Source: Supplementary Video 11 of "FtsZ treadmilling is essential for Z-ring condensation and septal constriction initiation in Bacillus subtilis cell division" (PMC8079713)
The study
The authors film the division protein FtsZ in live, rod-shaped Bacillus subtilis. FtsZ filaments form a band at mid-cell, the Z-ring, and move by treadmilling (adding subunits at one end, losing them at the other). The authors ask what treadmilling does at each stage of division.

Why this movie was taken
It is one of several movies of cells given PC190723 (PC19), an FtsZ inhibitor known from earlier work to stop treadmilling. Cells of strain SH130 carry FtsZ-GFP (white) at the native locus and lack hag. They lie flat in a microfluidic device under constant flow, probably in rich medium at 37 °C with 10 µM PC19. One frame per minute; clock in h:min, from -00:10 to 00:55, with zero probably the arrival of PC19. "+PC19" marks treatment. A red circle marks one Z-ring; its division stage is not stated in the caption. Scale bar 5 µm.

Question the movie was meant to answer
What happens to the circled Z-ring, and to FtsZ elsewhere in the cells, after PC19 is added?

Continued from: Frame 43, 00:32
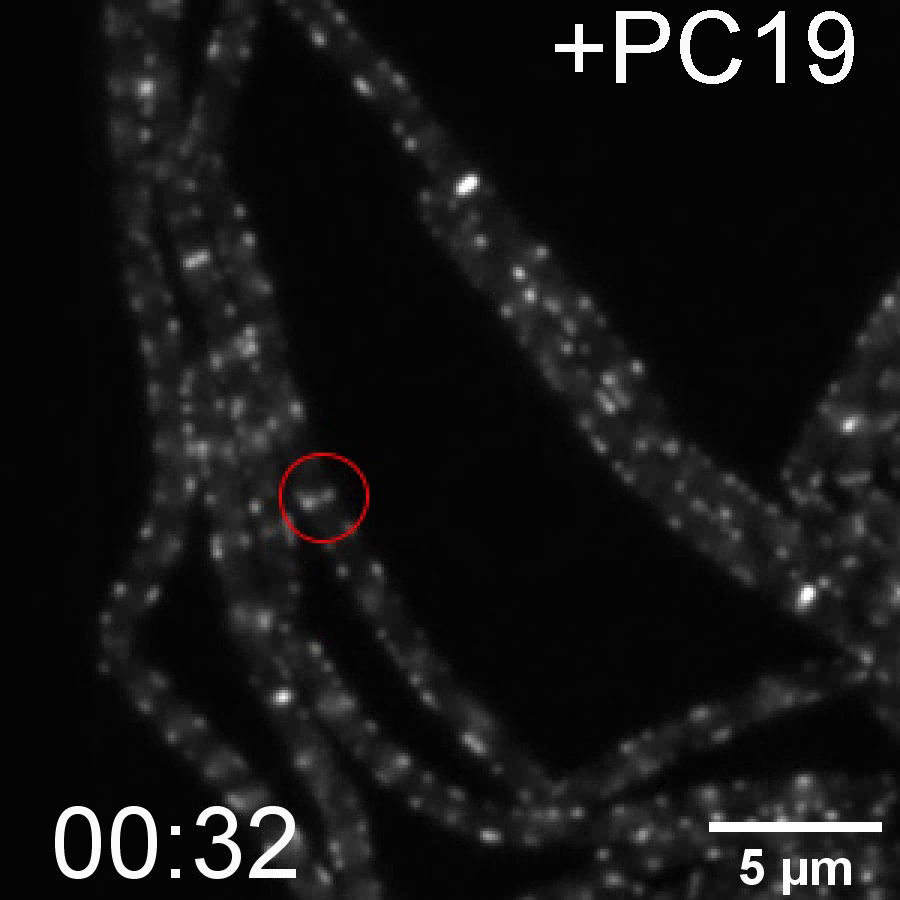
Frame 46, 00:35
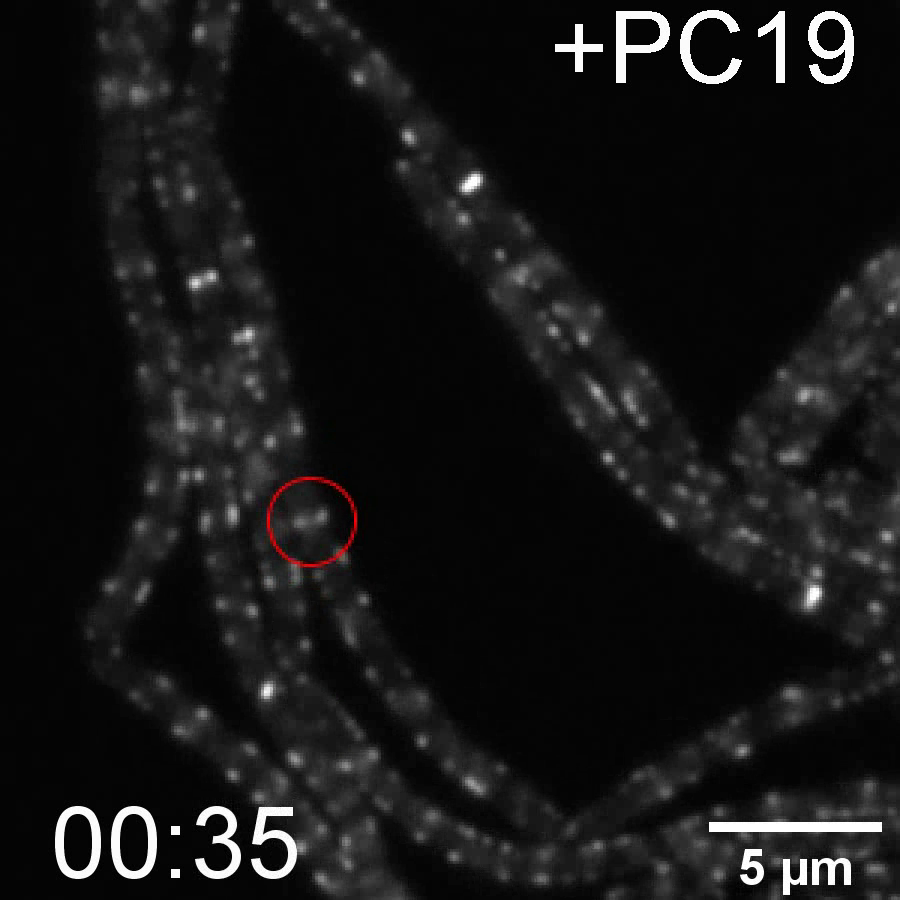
PC19 lets FtsZ keep clustering, but mostly along the cell rather than around it. In the paired chains on the right, separate foci give way by 00:34 to two short lengthwise streaks, still present at 00:35. The earlier edge streak in the circled chain also persists. Probably stabilised filaments are bundling, or foci are lining up, along the membrane without the turnover that would sort them into a ring.

The circled ring remains arrested: its two spots and faint bridge stay about 0.6 µm apart, with no net change in FtsZ. The left-hand ring stays a compact spot throughout, as expected for advanced closure. The two bright right-hand rings show no clear narrowing over these three minutes.

Higher in the left-hand group, one narrow band gains roughly a fifth more FtsZ as it shifts from a bar to brighter paired spots. PC19 therefore does not erase every band-like structure, and an established ring can still accumulate FtsZ. The adjacent branch's end-to-ring distance grows by about 9%, confirming continued elongation.

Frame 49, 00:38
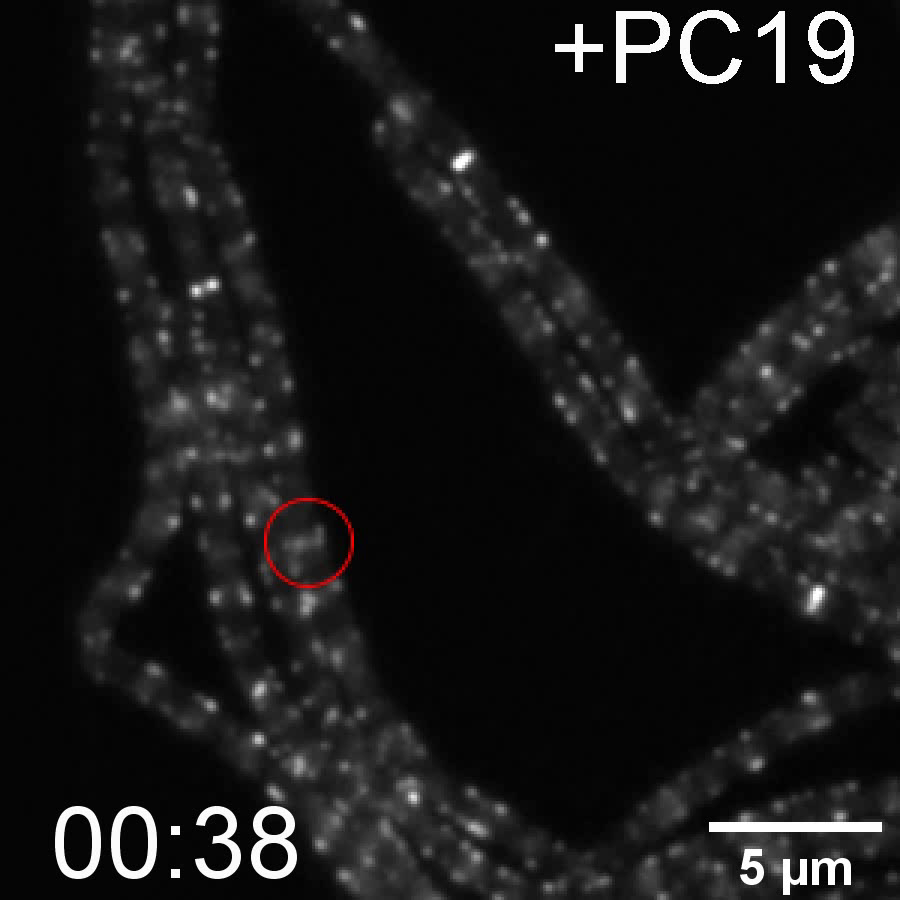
FtsZ under PC19 is held out of rings but is not frozen: its clusters keep forming and breaking up. In the paired chains on the right, the two lengthwise streaks have become separate foci by 00:38, so that clustering was more transient than the last note implied. The edge streak low in the circled chain persists. Stabilised filaments may still associate loosely and drift along the membrane, though changes in focus could contribute.

The circled ring is a dim pair of spots joined by a faint bar until 00:37. At 00:38 its FtsZ looks patchier, with one edge spot drawn out along the cell. This hints at loosening, but it is one frame, and an earlier loosening reversed. The site shows no constriction.

In the left-hand group, the upper narrow band keeps its paired spots, while a weaker band just below loses its shape, probably by dispersing. The compact left-hand ring dims, fitting late closure. The two bright right-hand rings hold their size, and the adjacent branch's end-to-ring distance grows by about 8%.

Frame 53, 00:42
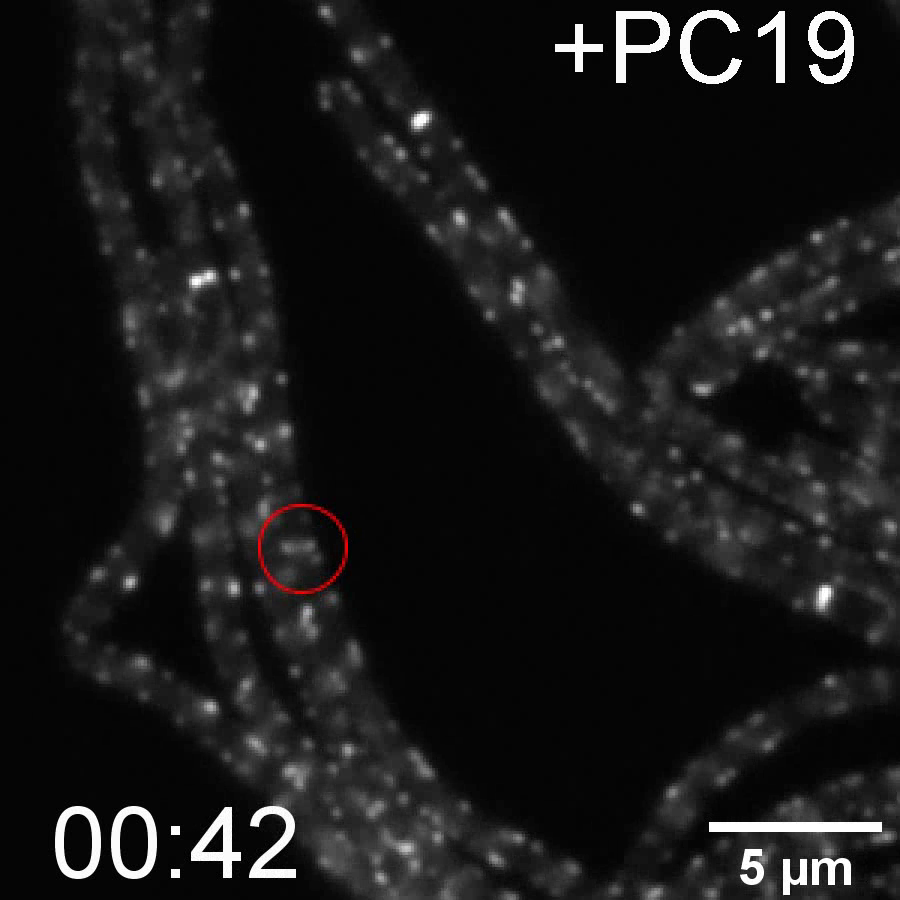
PC19 keeps the circled young ring arrested but does not dismantle it. The loosening suggested at 00:38 did not last: its FtsZ resolves into two edge spots by 00:40 and a dim, narrow bar at 00:42, with the spots still about 0.6 µm apart. This is probably retained filaments shifting locally or coming into focus rather than progress, since the site gains no FtsZ and does not narrow further.

Elsewhere, clusters come and go within minutes. In the right-hand branch a focus brightens, becomes a short streak by 00:40, then breaks up, while in the paired chains two foci become a bright cluster by 00:42. PC19 therefore still allows filaments to associate and separate, perhaps by drift or collision, but no new condensed ring results.

The upper-right ring keeps closing: it shortens from about 0.65 to 0.55 µm in four minutes, after being full-width when PC19 arrived. The upper left-hand band's spots join into a bar, and the ring in the adjacent branch holds its size. Rings assembled earlier can thus constrict slowly through tens of minutes of treatment. The adjacent branch's end-to-ring distance grows by about 11%, so elongation continues.

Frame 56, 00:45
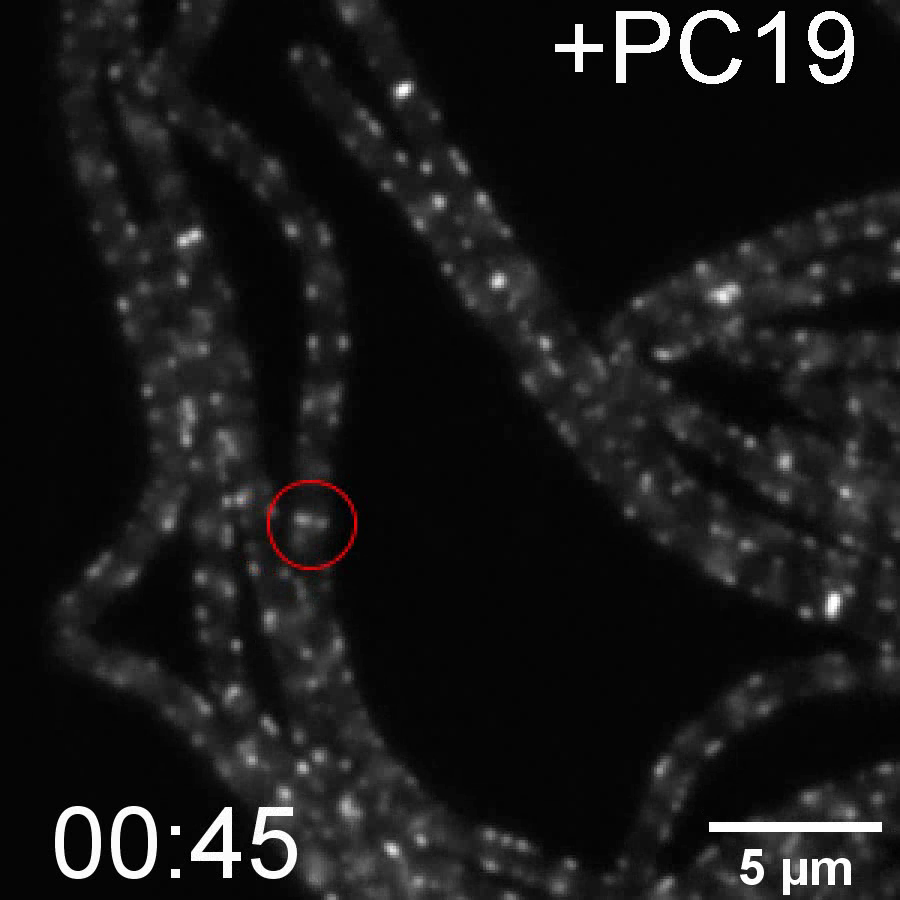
Cells that keep elongating while joined end to end now make the circled chain buckle: a gap opens beside it by 00:44, and at 00:45 it bows sharply away from its neighbours. It has probably stored length between points where it is held, then slipped free, perhaps helped by flow. A growing chain can buckle whether or not its cells divide, so this reports growth rather than the division block. The adjacent branch's end-to-ring distance grows by about 8% in three minutes.

Peeling away gives a clear view of a single chain. Over roughly 14 µm above the circled site, FtsZ forms only edge foci, one faint opposed pair and a loose patch, with no condensed ring. Overlap with neighbouring cells was therefore not hiding new rings there. The circled ring stays dim, two spots joined by a faint bar, so it survives the bending without maturing.

The upper-right ring is now a compact spot about 0.5 µm across, half its width when PC19 arrived, and is dimming, as expected in late closure. A cluster in the paired chains compacts to one focus while another brightens in the right-hand branch. The upper left-hand band shortens slightly and dims.

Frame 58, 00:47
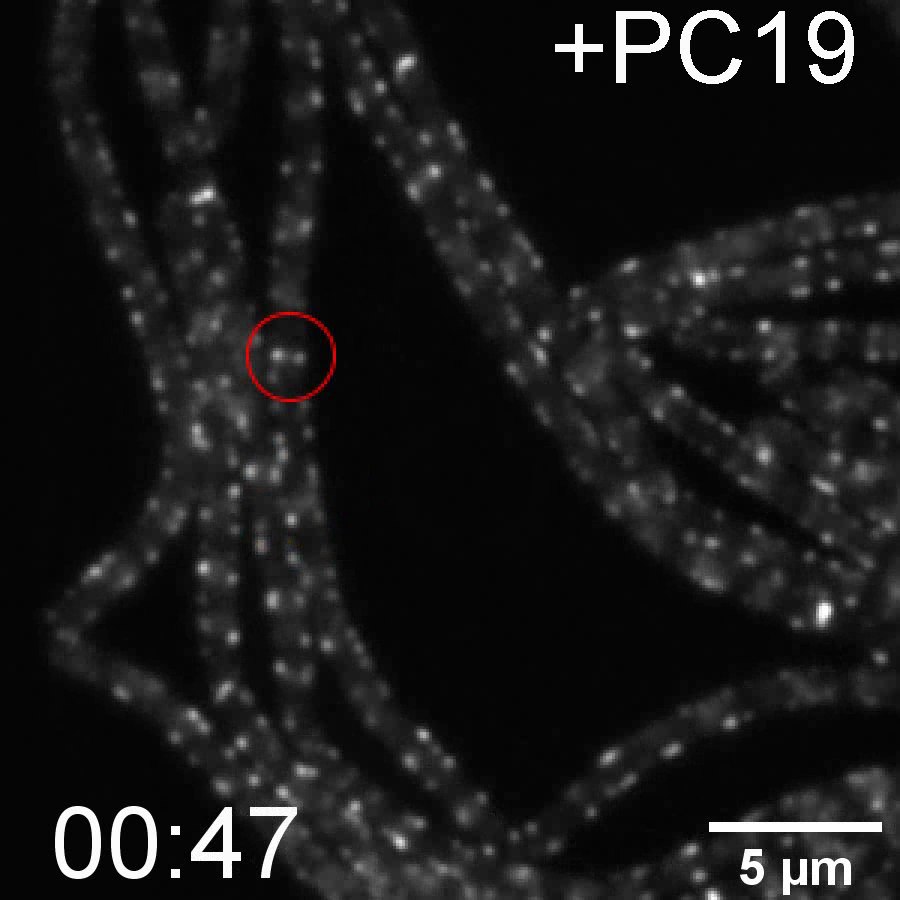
The circled chain releases its stored bend, and its FtsZ pattern travels with it. The bow reaches the adjacent branch by 00:46, then straightens by 00:47, carrying the circled site about 4 µm along the chain's length in a minute. That is far faster than its elongation, so this is probably mechanical slippage, perhaps aided by flow.

The circled ring, the opposed pair above it and the loose patch between them keep their order, as expected for filaments attached to the membrane. The ring remains two dim spots joined faintly, about 0.6 µm apart. That is a little less than the 0.7 µm of unconstricted rings before treatment, so slight narrowing or a tilted view is possible. The wider spacing of the opposed pair is a poor comparison, because isolated edge foci also sit further apart than the spots of a full-width ring.

Another stretch freed lower down contains edge foci but no condensed ring. The upper left-hand band continues to shorten, to about 0.65 µm, while the lower right band holds its size. The compact upper-right ring is also still in view, small and dimming.

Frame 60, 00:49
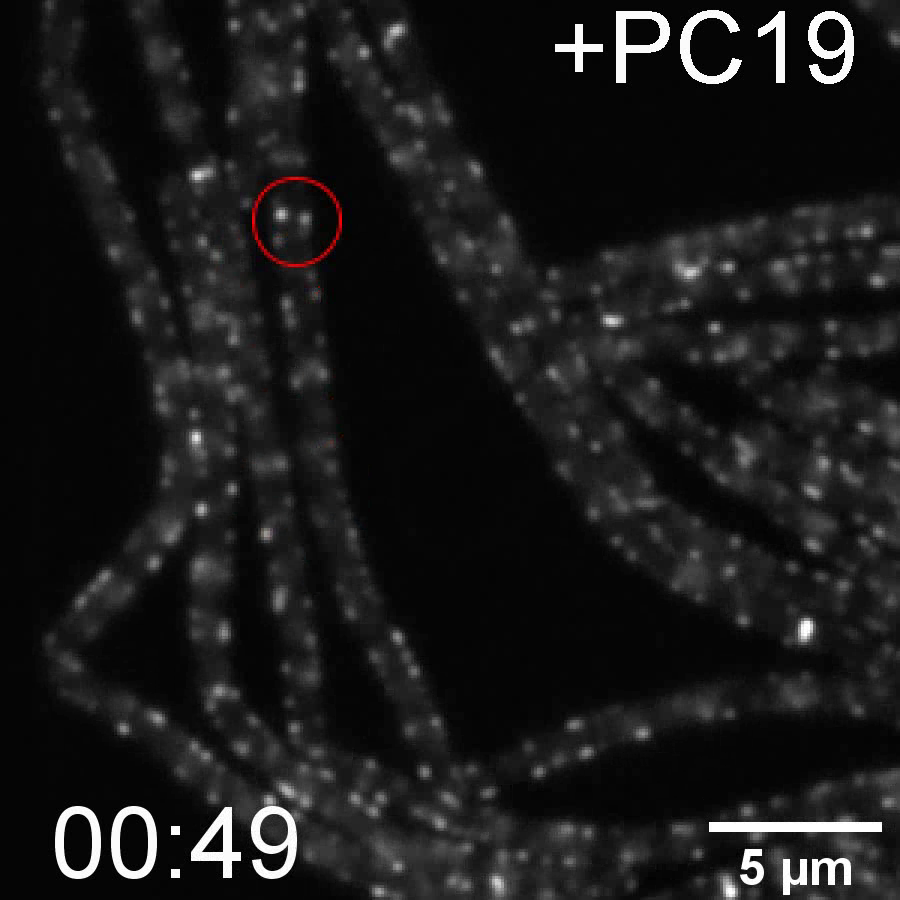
PC19 still holds the circled ring open and sparse, even as its chain slides about 2.6 µm in the first minute and 1.3 µm in the second. The slowing fits release of stored mechanical strain, with growth continuing: the distance from the ring to an edge cluster lower down, apparently the same one, increases by roughly 6%, though straightening contributes.

The ring's spots sharpen, their spacing returns to nearly 0.7 µm, and the faint bridge between them weakens by 00:49. The spacing is again that of a full-width ring, so the earlier closer spacing was probably tilt or focus rather than constriction. A weaker focus beside one spot travels with it, slightly displaced along the cell, so FtsZ stays membrane-attached without being gathered into the ring, probably because treadmilling is blocked.

About 1.7 µm above, a diffuse patch becomes a faint crosswise band by 00:48 and remains dim. Below, newly separated chains reveal edge foci and loose bands but no bright, condensed ring. The older upper left-hand band, by contrast, shortens further, to about 0.6 µm, so its constriction is advancing.

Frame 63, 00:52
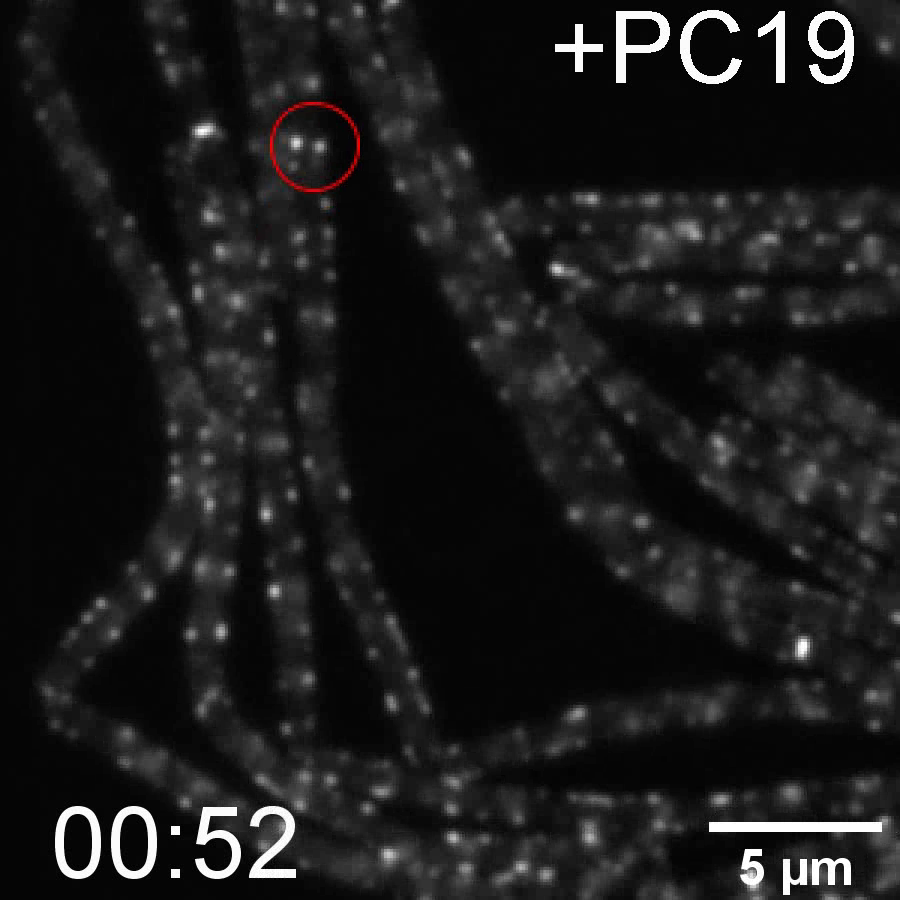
PC19 still leaves the circled ring arrested while its cell chain keeps lengthening. The ring's two FtsZ spots look slightly brighter but hold their separation of about 0.7 µm, with no merging or inward movement. Such a small gain could be focus, and it is not condensation into a tight ring. The distance from this ring to two loose FtsZ patches lower in the chain grows by about 11–12% in three minutes, so growth continues, although straightening may add to it. The ring itself moves about 2.2 µm, more slowly than during the earlier release, so much of the stored strain has probably gone.

In the right-hand chains, a short bright FtsZ streak travels with a shifting cell end, and an irregular cluster in a diagonal chain persists throughout. Stabilised filaments can therefore stay clustered for minutes without becoming a ring. The newly exposed chains also lack condensed rings, and the two older bright bands show no clear further closure.

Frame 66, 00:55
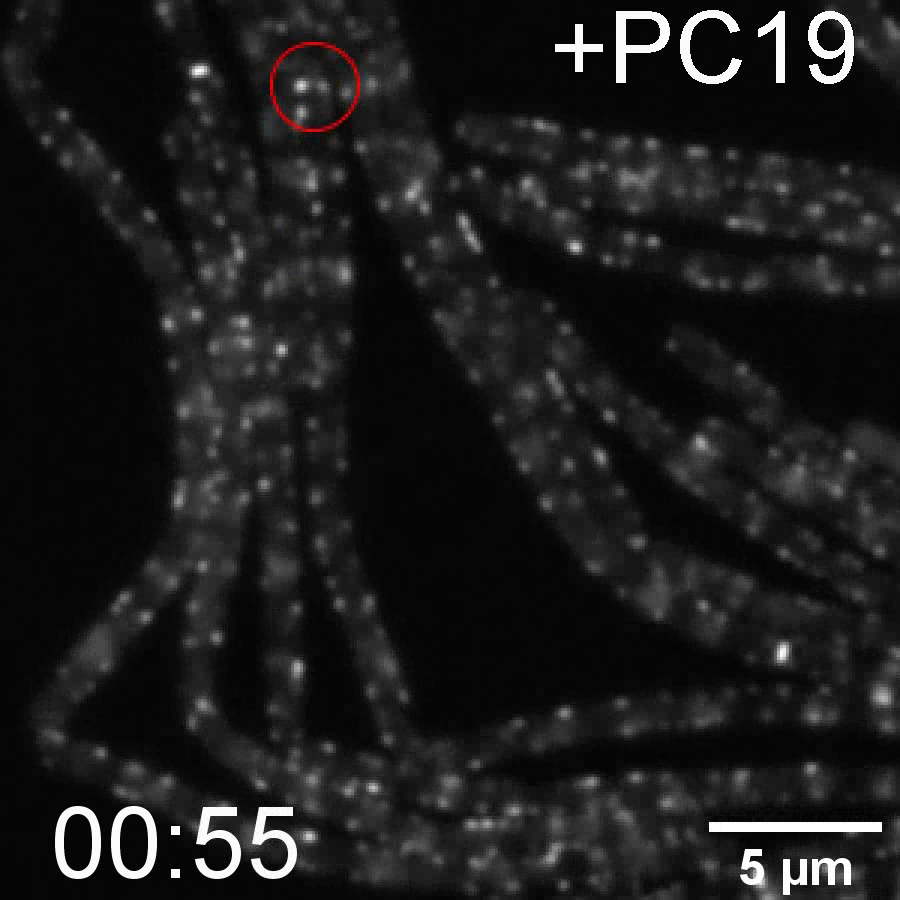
PC19-treated cells end this record elongated and slipping past one another, with FtsZ on the membrane but the circled site still undivided. Its two spots stay about 0.6–0.7 µm apart. One brightens further until 00:54 and then falls back, while its partner fades, so FtsZ gathers at one point of the circumference rather than in a tighter ring. A displaced focus alongside also sharpens, again suggesting FtsZ retained locally without condensation.

FtsZ still rearranges elsewhere: a lengthwise streak appears in a diagonal chain by 00:53 and persists, while an irregular cluster nearby compacts into a focus. These are probably stabilised filaments associating without being sorted into rings.

Over 55 minutes, the circled ring did not close and no bright new ring formed. Rings assembled earlier did advance, including three that were at or near full width when PC19 arrived: the upper left-hand band has now shortened to about 0.45 µm and the lower right one to about 0.55 µm, and the upper-right ring was compact before leaving view. This fits treadmilling being needed early but not later, with the switch perhaps falling before narrowing becomes visible.

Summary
FtsZ assembles from a cytoplasmic pool into membrane-bound filaments. Treadmilling helps condense these into a Z-ring, which recruits the enzymes that build the septum. Before treatment (-00:10 to -00:01), the circled site gathered loose FtsZ patches into a narrow, full-width band, while brighter rings constricted and the chains lengthened. Between 00:00 and 00:01, about a quarter of the diffuse signal was lost as membrane foci appeared, probably because PC19 stabilises filaments and blocks recycling. Elongation nearly paused for two minutes, then recovered by about 00:10. Rings already constricting kept closing. Three rings that were at or near full width when PC19 arrived also narrowed, slowly: one from about 1.05 to 0.5 µm by 00:45, two others to about 0.5 µm by 00:55. The circled ring lost about 40% of its FtsZ by 00:06, partly regained it, and never closed. Elsewhere, FtsZ formed transient pairs, patches and lengthwise streaks, but no bright new ring, even where chains separated after 00:45 and overlap could no longer hide one. The circled chain buckled and slipped at 00:44–00:47.

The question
The movie answers in part. The circled ring persists but does not close. Its spots are about 0.7 µm apart at 00:09, 0.6 µm from 00:31 to 00:47, and 0.65–0.7 µm from 00:48 to 00:52. Because the spacing recovers as the spots sharpen, tilt or focus explains the dip better than constriction. FtsZ elsewhere shifts into foci by 00:01 and forms no lasting dense new ring. The three slowly narrowing rings show that the method would have seen closure, and that full width at treatment does not by itself mean arrest. From other work, 10 µM PC19 stops treadmilling within seconds, and constriction no longer needs treadmilling once begun [PMC10994842]. This fits arrest before constriction starts. Treadmilling, septal synthesis and the ring's exact stage are not shown, and there is no untreated or washout comparison. In a companion treated movie (Supplementary Video 12), a circled ring that had condensed by -00:04 gained FtsZ and closed by about 00:38, so one arrested ring cannot stand for all condensed rings.

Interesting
First, FtsZ redistributes within one frame (00:00 to 00:01) and foci appear along the whole cell. I am confident of the change. It could mean that PC19 overrides the controls confining assembly to mid-cell. Fast imaging with and without Min proteins or nucleoid occlusion factors would test this.

Second, some FtsZ forms streaks along the cell axis (00:34, and 00:53 to 00:55), not around it. Stabilised filaments may lose circumferential alignment, or foci may simply line up; confidence is moderate to low. Super-resolution or polarised fluorescence imaging could distinguish these.

Third, at the time of treatment the circled ring held about as much FtsZ as the three rings that later narrowed, yet only it stayed open. I am fairly confident of this difference. Those three were already assembled at -00:10, when the circled site was still loose, so they may have loaded septal enzymes or begun constricting invisibly. Alternatively, rings may simply vary. Imaging FtsZ with PBP2B and pulse-labelled new wall in many rings of known age would tell.

